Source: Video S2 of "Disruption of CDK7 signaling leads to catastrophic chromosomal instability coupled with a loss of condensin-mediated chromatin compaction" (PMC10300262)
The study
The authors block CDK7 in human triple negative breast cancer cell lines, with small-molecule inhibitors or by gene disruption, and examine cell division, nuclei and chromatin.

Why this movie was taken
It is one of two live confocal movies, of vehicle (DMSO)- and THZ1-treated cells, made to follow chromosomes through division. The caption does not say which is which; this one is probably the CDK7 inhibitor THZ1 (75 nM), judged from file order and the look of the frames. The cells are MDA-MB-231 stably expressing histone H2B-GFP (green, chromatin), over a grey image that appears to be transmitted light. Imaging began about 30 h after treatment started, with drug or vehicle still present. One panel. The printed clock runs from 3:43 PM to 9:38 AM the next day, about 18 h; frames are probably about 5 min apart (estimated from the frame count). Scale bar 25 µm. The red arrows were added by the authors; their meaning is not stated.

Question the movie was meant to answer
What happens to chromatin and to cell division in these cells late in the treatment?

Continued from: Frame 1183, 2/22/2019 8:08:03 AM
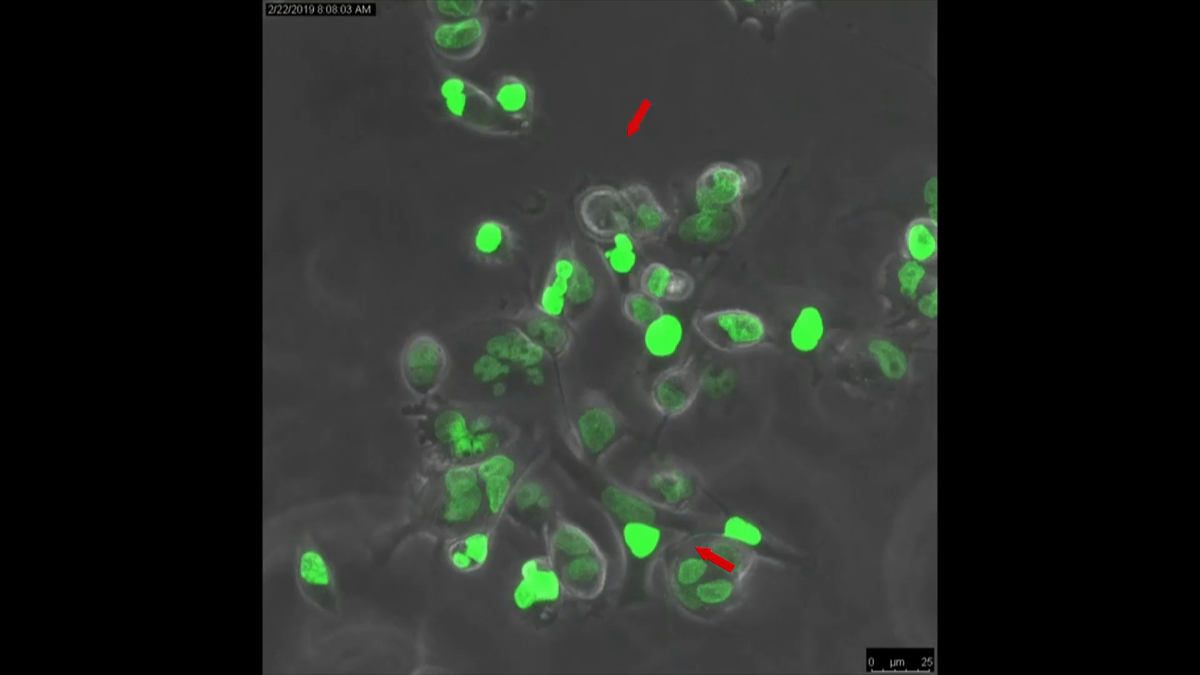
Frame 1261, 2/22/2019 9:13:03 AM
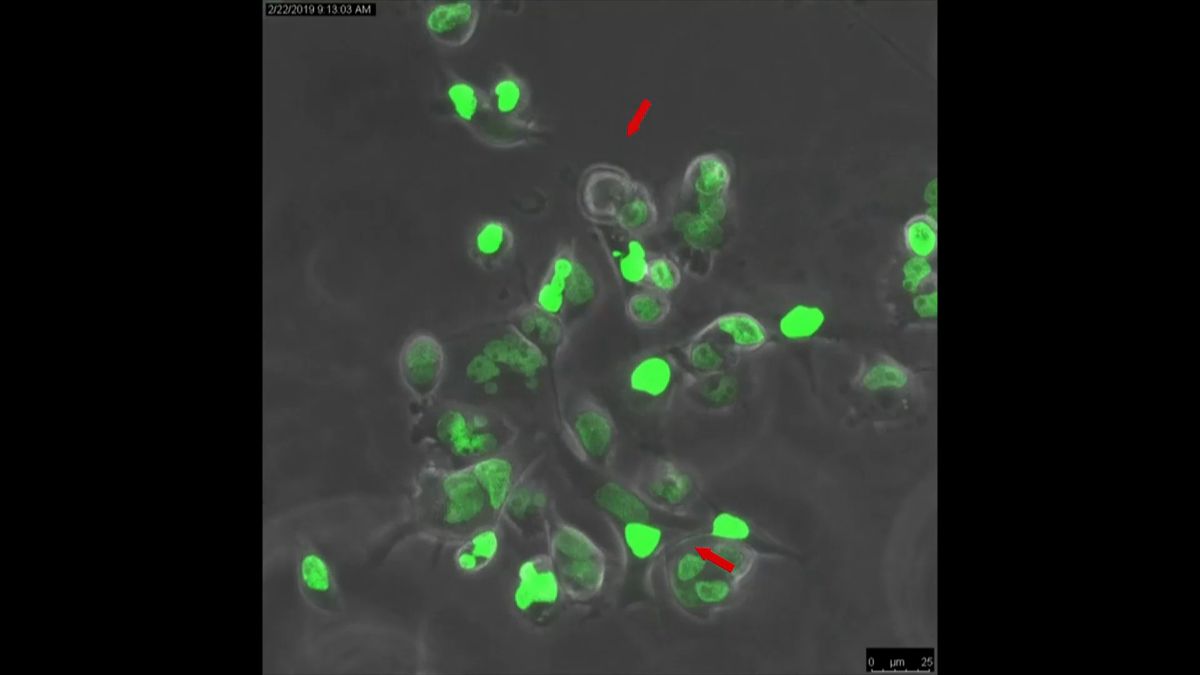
Crossing migration paths keep deforming the abnormal nuclei, and one seems to be shedding a piece of chromatin. The bilobed nucleus beside the vacuolated cells, which is the sister that crawled away from the upper bridge, shifted about 6 µm, and its small bleb was drawn out on a narrow neck until it stood as a nearly free H2B speck from about 8:48 and a clearer one by 9:08. It is the second candidate, after the bud of the other sister of that bridge, for a micronucleus budding from an interphase nucleus, although a thin neck may still join them and earlier blebs were taken back. Known from other work, such buds rarely become micronuclei (PMC2851613).

In the central group, the large bright nucleus slid about 19 µm, mostly between 8:18 and 8:48. The dim cell that had rounded again moved about 22 µm the other way, to the spindle-shaped cell, as its outline became angular with short processes, fitting renewed attachment rather than death. The bright nucleus beyond turned sideways as its cell reoriented.

In the upper left cell, the two lobes merged into one compact nucleus, which argues that the waist was deformation, not segregation. The four-lobed cell's chromatin stayed clumped. I see no mitosis.

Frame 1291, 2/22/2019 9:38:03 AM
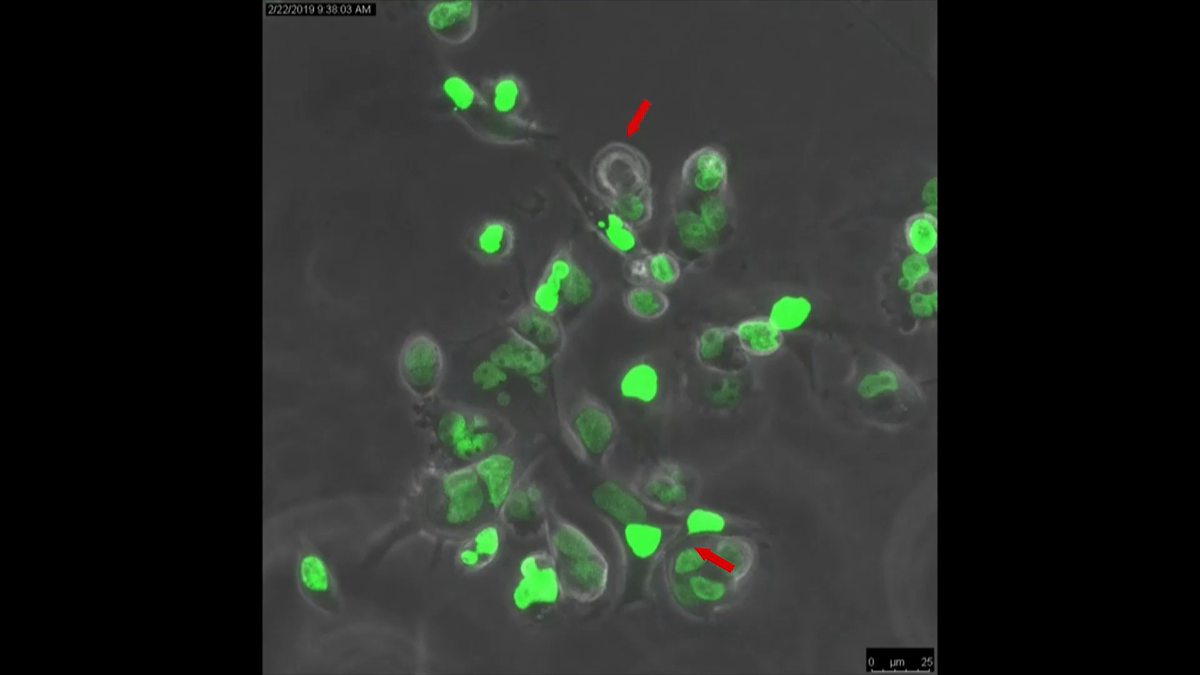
The chromatin speck that came off the bilobed nucleus is probably carried inside the same cell: as the cell stretched past the vacuolated cells and its nucleus moved about 14 µm, mostly after 9:23, the speck travelled the same distance just ahead of it. This strengthens the micronucleus reading, although a hidden neck could still join them. The two lobes drew into one elongated nucleus along the migration axis, again showing deformation rather than segregation.

In the right-hand cluster, the cell with textured chromatin slid about 9 µm off its dim neighbour and rounded up as a bright nucleus moved to touch it, without any plate forming. Another bright nucleus moved about 11 µm along its cell.

No cell visibly divided in 18 hours of film. In the study's companion movie, probably the vehicle control, a cell goes from an aligned plate to two separated daughters in about 20 minutes, four frames, so divisions here should have been seen. This fits a block or long delay before mitosis, probably from CDK7 inhibition, in motile cells carrying earlier bridges. Lobed and multiple nuclei also occur in the companion movie, so they cannot be put down to the inhibitor from film alone. The arrest's cell-cycle stage and cause need other assays.

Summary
Normally, sister chromatids separate completely, nuclei reform and cytokinesis parts the cells. From other work, CDK7 supports this by activating CDK1 and other CDKs and by sustaining RNA polymerase II transcription. When filming starts (3:43 PM), H2B-GFP already shows two apparent chromatin bridges, lobed nuclei and cells holding several nuclei, probably left by failed divisions before filming. Interphase cells then crawl apart and strain the bridges. The upper thread separates from both sisters by about 6:43 PM and persists as a travelling remnant until at least 4:33 AM. The lower pair loses its visible link around 7:23 PM, but from about 8:43 PM both sisters show H2B tails with a chromatin rod between them; the rod visibly joins the lower sister's tail at about 2:38–2:58 AM, and the upper sister's strand then fades. Both sisters of the upper bridge bud off H2B specks in interphase, one by 8:28 PM and the other from about 8:48 AM. Throughout, migration accompanies stretching, notching and blebbing of nuclei, usually reversed. Several cells round and respread without condensing chromosomes. One small cell loses its H2B and dies between about 6 and 8 AM. Most other cells stay motile to 9:38 AM, and none visibly divides.

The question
Partly answered. Chromatin late in treatment is bridged, lobed, multinucleate and sometimes fragmented (3:43 PM, 8:28 PM, 2:48 AM), and no metaphase plate, anaphase or completed division appears in 18 hours. The companion movie, probably vehicle, shows a cell passing from an aligned plate to two daughters in about 20 minutes, at the same 5-minute interval, and other rounded mitotic cells later. Divisions were therefore unlikely to be missed here, although saturated nuclei hide chromatin texture. This fits blocked or strongly delayed mitotic entry. Lobed and multiple nuclei are also common in the companion movie, so the lack of mitosis separates the two films better than nuclear shape does. The film does not show the earlier failures happening, identify the arrest stage or prove that CDK7 inhibition caused them; treatment identity is inferred, and each condition is one field.

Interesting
1. Bridges outlast mitosis by many hours and seem to be stretched and finally broken by crawling (6:13 PM, 2:48 AM). In other cells, bridge breakage needs actomyosin force (PMC7347108). Persistence: fairly sure; breakage by traction: moderately. Remnants may be carried in thin cell processes and might expose DNA to cytosolic sensors, which is speculative. Test with membrane and DNA dyes, BAF and cGAS reporters, laser cutting of the strand and myosin inhibition.

2. Both sisters of the upper bridge later budded specks from interphase nuclei (8:28 PM, 8:48 AM), so a bridge may leave the nucleus prone to shed chromatin. Buds can arise from bridge remnants or from interphase nuclei (PMC2851613). Moderate to low confidence, because it is one pair, other nuclei also bleb and necks may be hidden. Test with z-stacks, lamin and NLS reporters and lineage tracking of bridged and unbridged sisters.

3. Contact and loss of adhesion mimic nuclear and mitotic events: cells round and respread without mitosis, and one nucleus bends into a crescent around a dim rounded neighbour (12:33–4:33 AM), either cell-in-cell or tight overlap. Confident of the shapes, unsure of the cause. Test with membrane labels in two colours, FUCCI, cyclin B1 and paxillin reporters, phospho-H3 staining and a caspase sensor.

